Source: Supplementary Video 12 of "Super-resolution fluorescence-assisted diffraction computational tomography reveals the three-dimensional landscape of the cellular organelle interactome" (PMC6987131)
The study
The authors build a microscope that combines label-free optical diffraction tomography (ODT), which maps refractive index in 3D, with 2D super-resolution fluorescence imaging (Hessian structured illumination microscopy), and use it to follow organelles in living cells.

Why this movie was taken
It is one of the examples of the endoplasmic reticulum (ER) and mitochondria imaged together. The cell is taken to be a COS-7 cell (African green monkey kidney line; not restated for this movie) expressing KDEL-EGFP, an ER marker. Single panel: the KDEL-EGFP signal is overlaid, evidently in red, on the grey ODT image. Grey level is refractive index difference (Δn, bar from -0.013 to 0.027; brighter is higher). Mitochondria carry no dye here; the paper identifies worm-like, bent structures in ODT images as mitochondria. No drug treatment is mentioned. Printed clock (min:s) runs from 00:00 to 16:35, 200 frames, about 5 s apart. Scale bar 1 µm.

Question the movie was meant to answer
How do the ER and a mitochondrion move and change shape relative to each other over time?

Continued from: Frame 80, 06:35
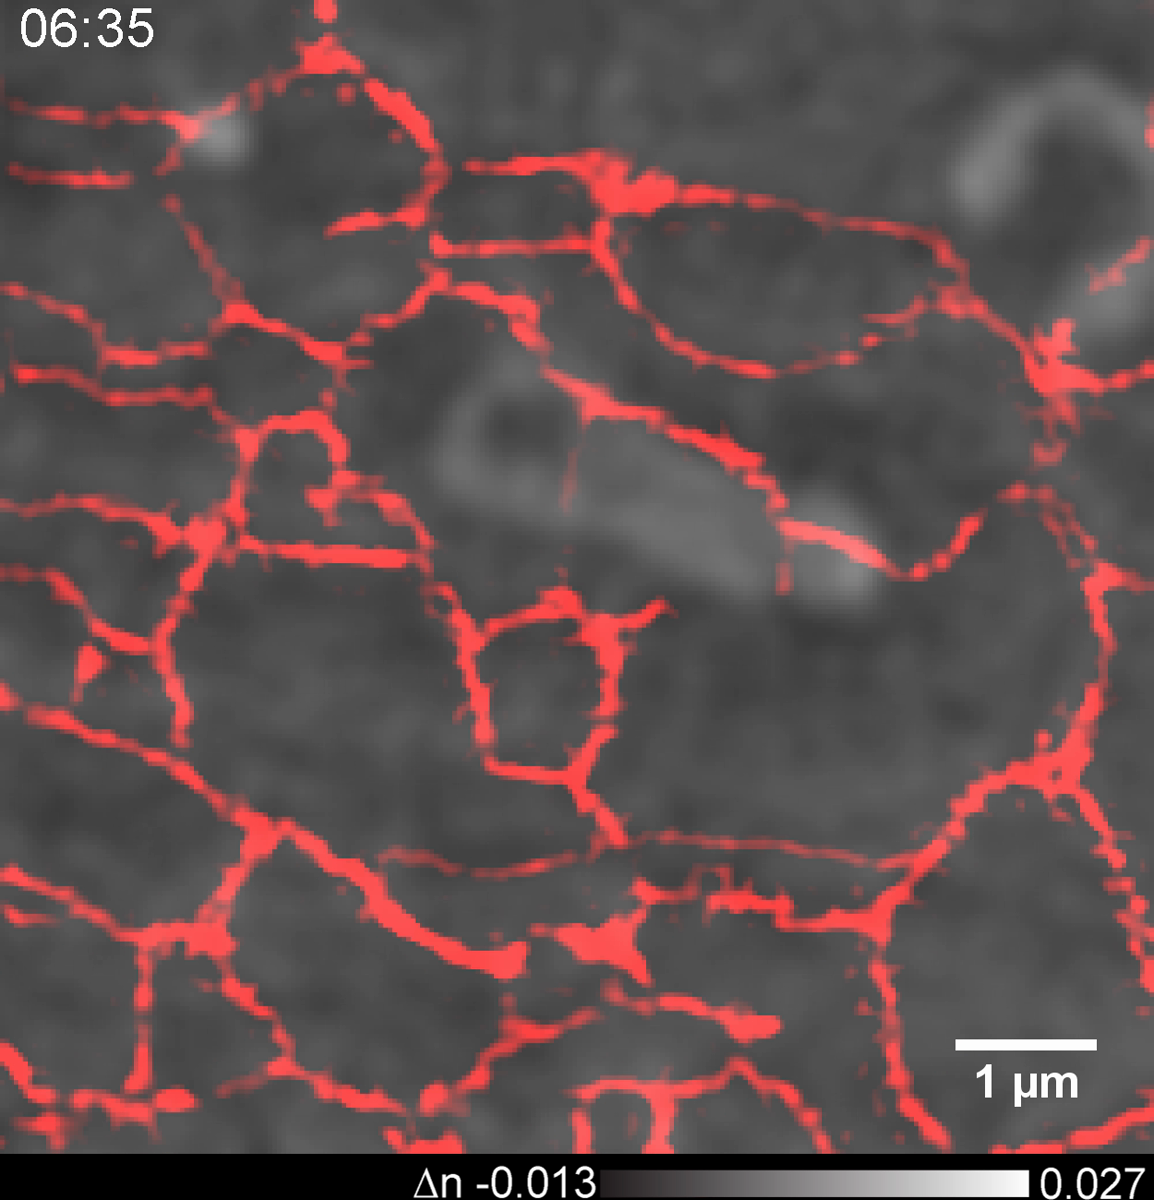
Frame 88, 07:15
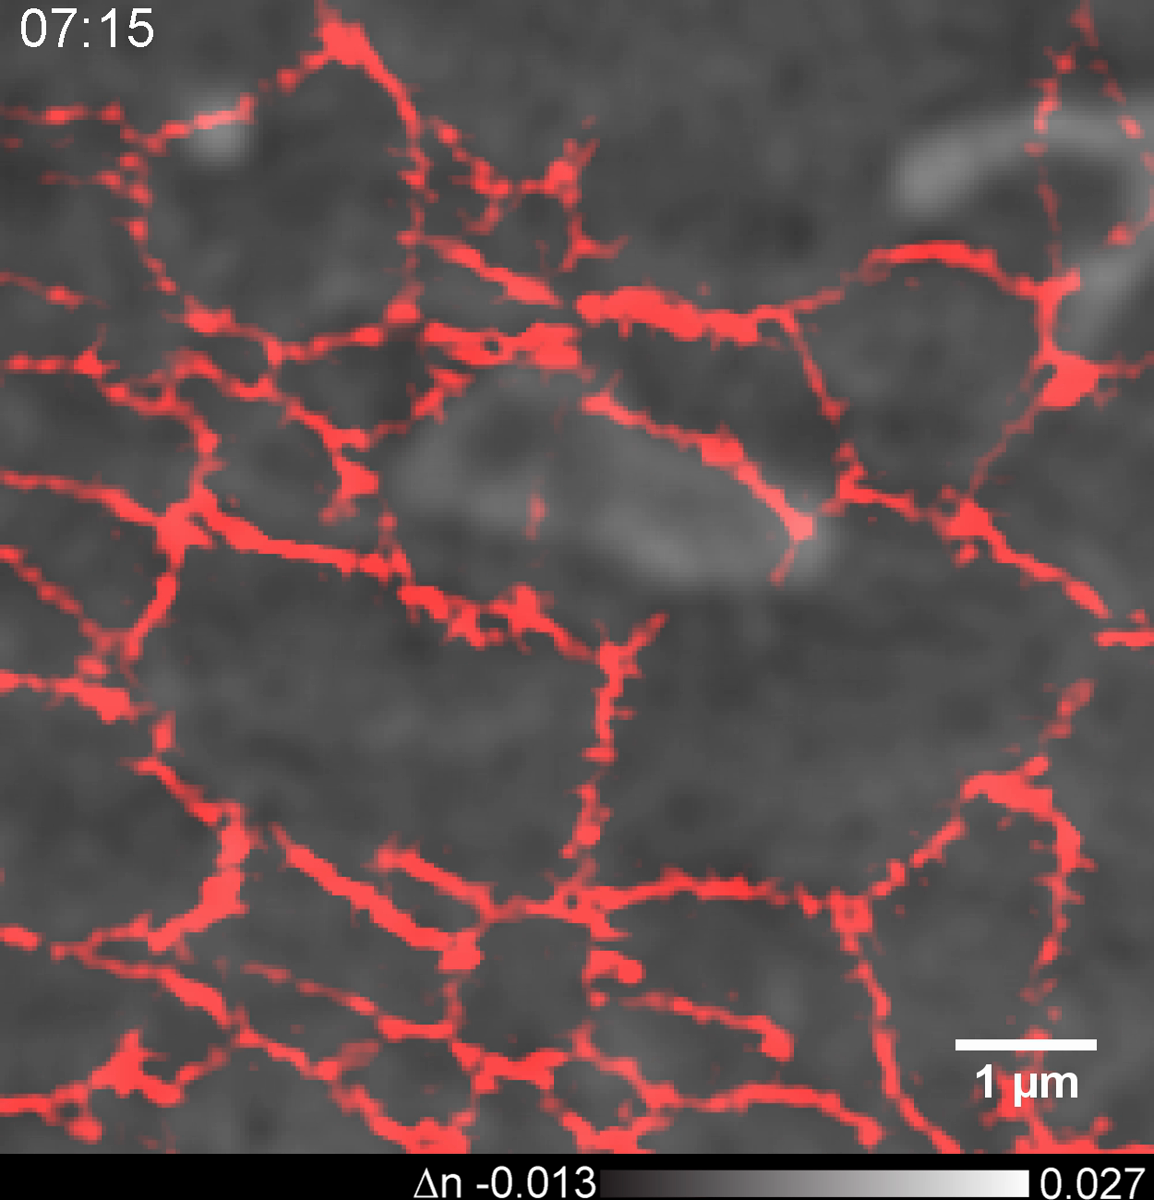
The ER network above the mitochondrion consolidates and comes down onto it. The large polygon there breaks open at 06:40, its lower tubule is gone by 06:50, and the dense ER patch stretches along the remaining strand. By 07:00 this thickened strand lies just above the loop, and by 07:10 tubules converge there. Tubule sliding and junction merging probably drive this. The polygon below the mitochondrion shrinks to a tiny ring and then disappears, consistent with ring closure, a common way ER networks lose polygons in other cells.

The mitochondrion shifts left. Its right tip retreats gradually by about 0.3 µm; its left end follows mainly after 07:00. The dense body stays put, arguing against field drift. The loop loses only a little contrast and is still recognisable at 07:15, now beside a broad, rounded right lobe, so the organelle is folding into two parts rather than unfolding. ER still lines the right half and crosses near the tip, yet the bulb has blended back into the body, so the notch shows no progress toward division.

The second mitochondrion's arch flattens as its near end extends about 0.4 µm left; ER tubules cross it by 07:15.

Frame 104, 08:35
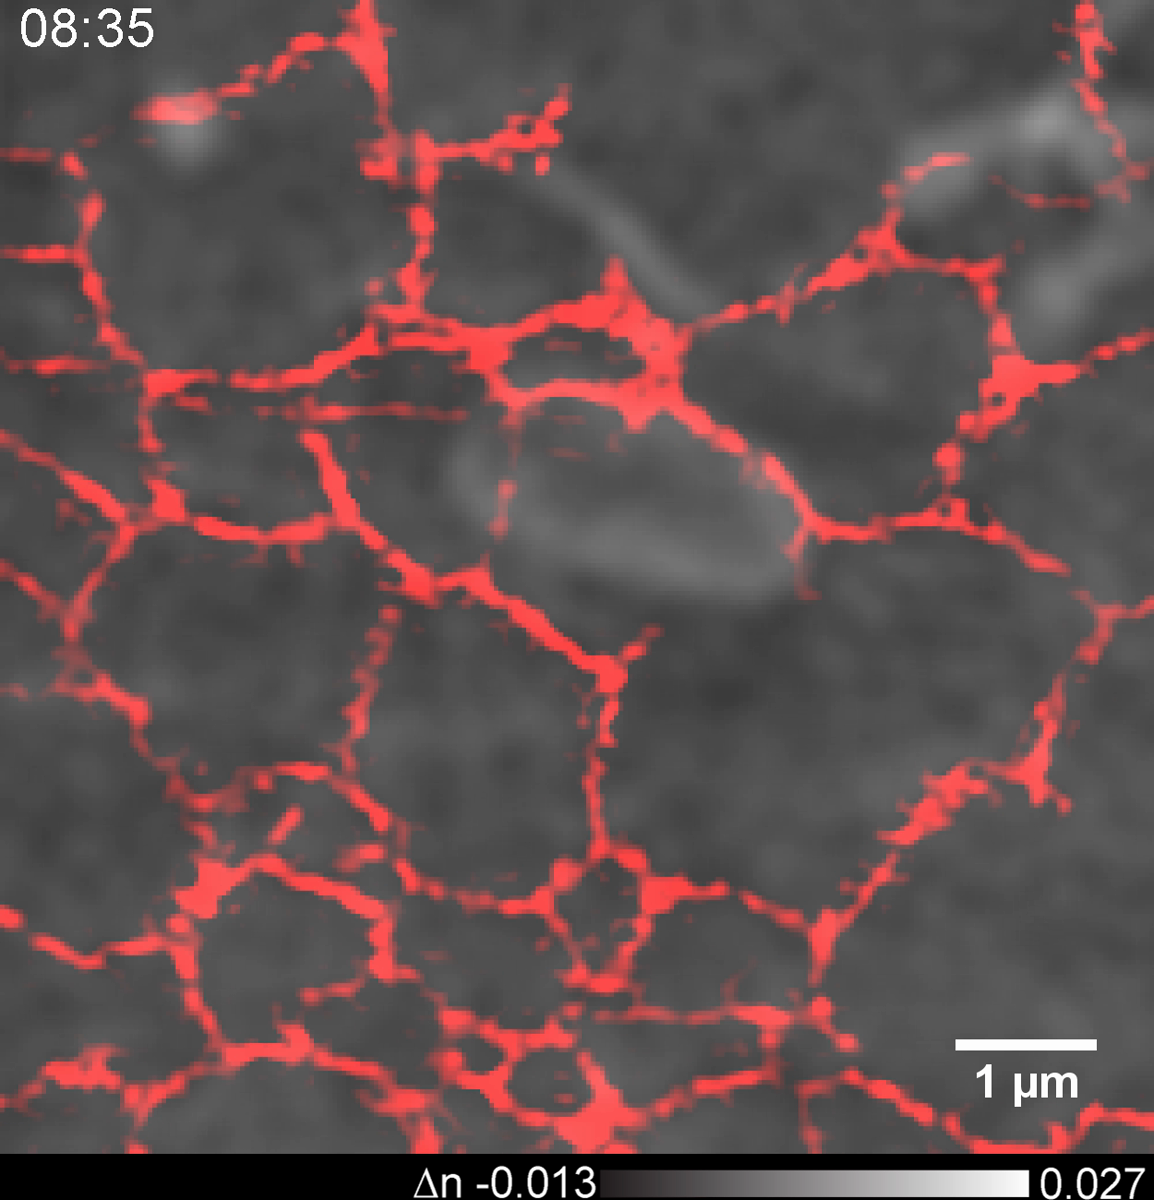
The mitochondrion compacts from a loop-and-lobe shape into one rounded body. Its left end moves inward, its right tip retracts, and by 07:35 the loop's single core gives way to a mottled interior, as the limbs of the fold come together or overlap. At 07:50 a pointed spike about 0.4 µm long shoots from its lower edge and is largely withdrawn by 07:55, probably a brief motor pull or failed tubule. The organelle then spans only about 2.5 µm. The right tip recovers about 0.3 µm, and by 08:35 it is a broad oval with a clearer rim and low-index core, consistent with a curled or flattened organelle.

As the mitochondrion withdraws, the ER stub at its right edge does not follow. Its tip stays still while the organelle's edge moves up to half a µm away and returns, so the tip is probably held by something other than this mitochondrion.

Elsewhere the ER frames it more tightly. Tubules merge above around a small polygon, and the faint strand over it lengthens without any narrowing beneath. Below, a short sprout at 08:10 becomes a bridge by 08:20, as tip growth and fusion would. A thin, high-index strand, probably another mitochondrion, reaches the upper ER junction by 08:35, by transport or entry into focus.

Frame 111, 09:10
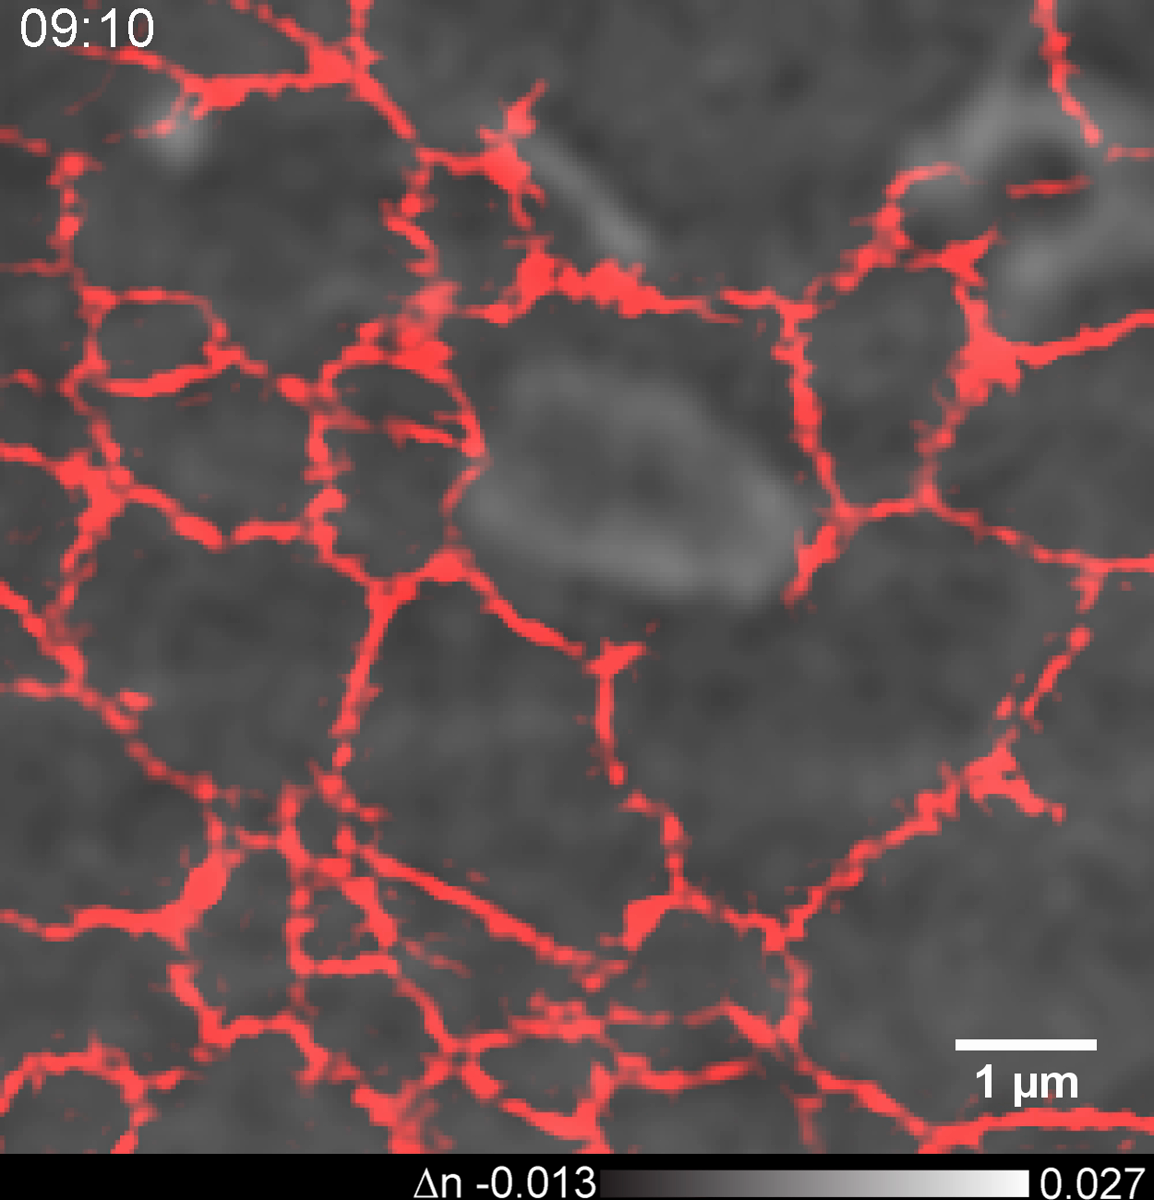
The ER pulls off the mitochondrion's upper side and re-forms as a loose frame around it. The small polygon above collapses by 08:45 as its lower tubule breaks or retracts, and its membrane gathers into a dense patch that then shifts about 0.5 µm away. The tubule lining the right half swings outward after 08:50, keeping ER close mainly at the tip. The strand that crossed the other end thickens and moves to its edge by 09:10. That crossing passed without constriction, so here ER proximity did not lead to division.

With the ER gone, the mitochondrion shows a nearly continuous rim around a wider low-index core, favouring a curled or ring-like form, though a flattened or swollen organelle remains possible. Its ends barely move, so the ER rearranges largely independently of it.

The thin strand's tip retreats about 0.5 µm alongside the dense patch, suggesting shared pulling or attachment. Elsewhere, a tubule extending at 08:50 closes a new small polygon by 09:05, as tip fusion would, while the ring in the lower network collapses.

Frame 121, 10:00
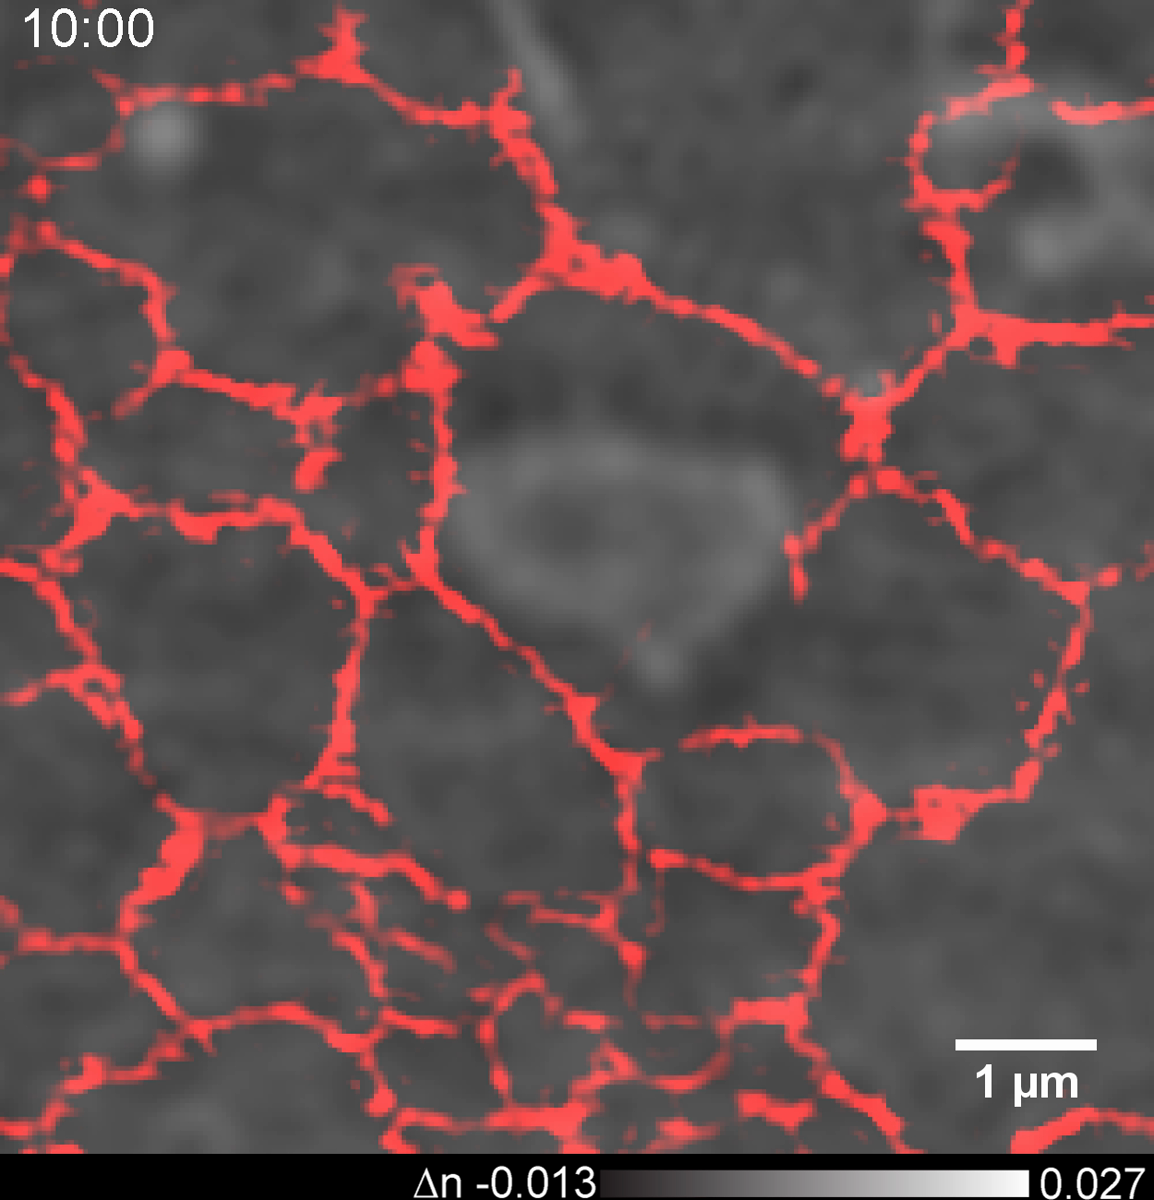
The ER now simplifies by losing small polygons, while the folded mitochondrion changes shape inside the enlarged space. The polygon off its right shoulder narrows by 09:25 and becomes a strand ending in a dense junction by 09:45, and the one above its left shoulder disappears over a similar time. A ring left of the mitochondrion collapses to a stub by 10:00. Junction sliding and ring closure probably drive these losses, with tension straightening the tubule below. New growth continues: one thin tubule probes outward at 09:20–09:25 and is lost, while another nearly closes a polygon below by 09:50.

The mitochondrion's upper edge descends about 0.5 µm, its core shrinks, and a blunt protrusion emerges below. Refolding or tilting could explain this; division is not evident. At its right edge the ER stub keeps its place while the tubules feeding it are rerouted, until by 09:20 it is the end of a single tubule. Stub and mitochondrion touch here in projection, but the stub also stayed put when the organelle withdrew around 07:50, so it may be anchored elsewhere.

The thin strand retreats about 1 µm, leaving the dense ER patch behind, which weakens the earlier suggestion of shared pulling.

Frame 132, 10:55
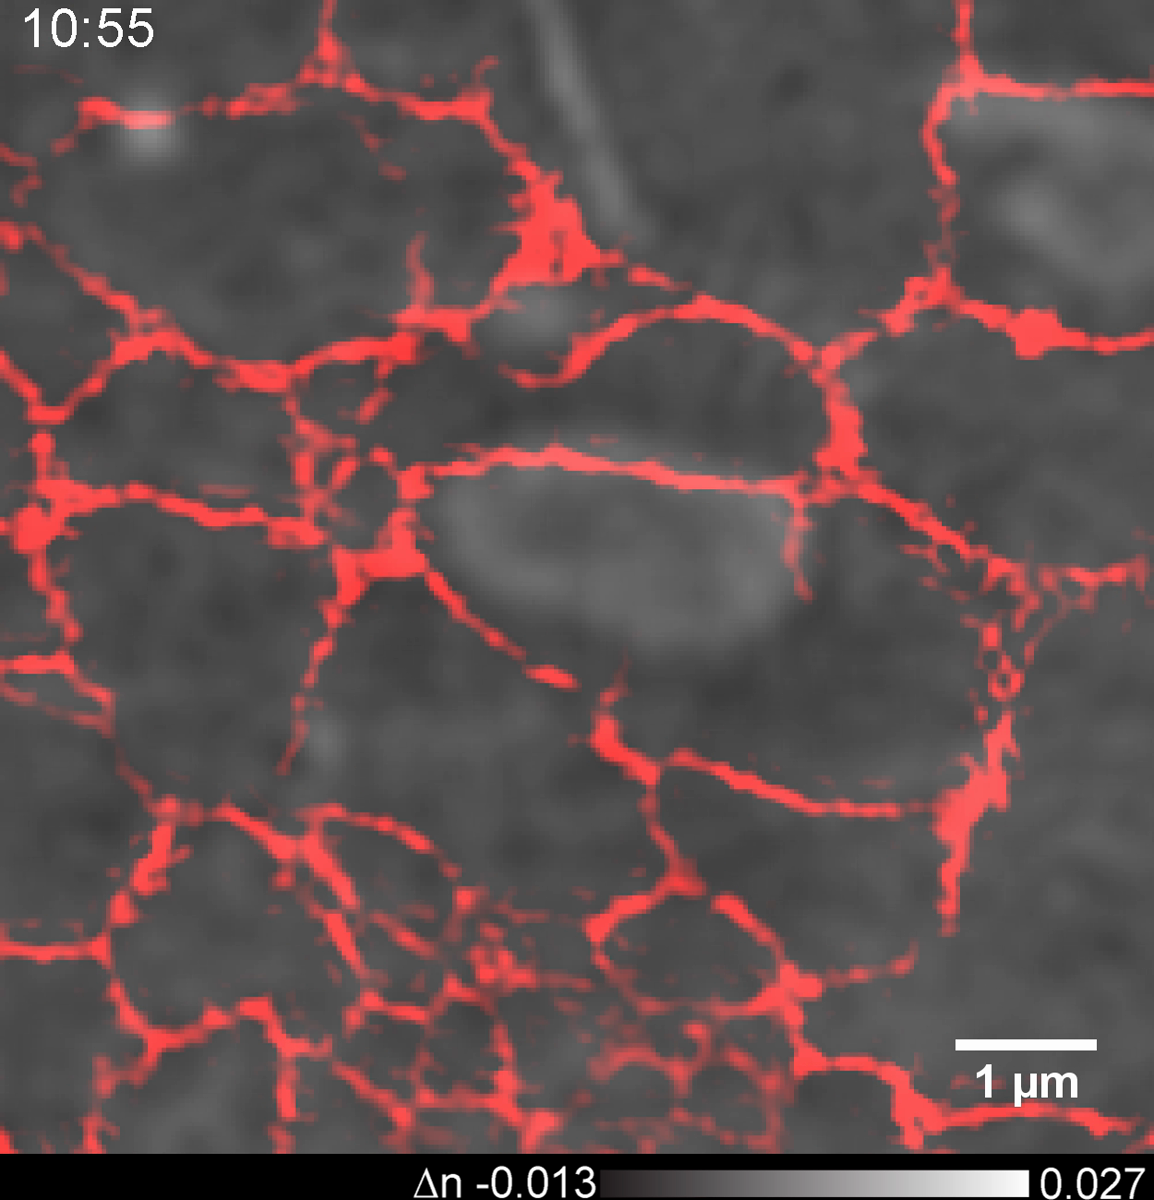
The ER lines the mitochondrion again, apparently building out from the stub at its right edge. A thin strand covers part of the upper rim at 10:05, spans it by 10:10 and is a robust tubule joined to the network at both ends by 10:20. Covering nearly 3 µm in about 10 s suits motor-driven tip growth or sliding of an existing tubule, though entry into focus is possible. It persists to 10:55. The stub stays visible in most frames, still at the same place.

The mitochondrion first sharpens its lower protrusion into a thin spike, about 0.4 µm beyond its resting edge at 10:05, then retracts it by 10:10 and rounds into a smooth oval with a less distinct core. It repeats the brief spike of 07:50, as intermittent motor pulling would, and no fragment separates.

Around them, the ER briefly rewires: the link to the upper-right junction is lost by 10:30, a parallel strand comes and goes, and the link is back by 10:45, leaving an arched tubule above the mitochondrion.

The thin strand re-advances about 0.9 µm to the dense ER patch, so it shuttles too.

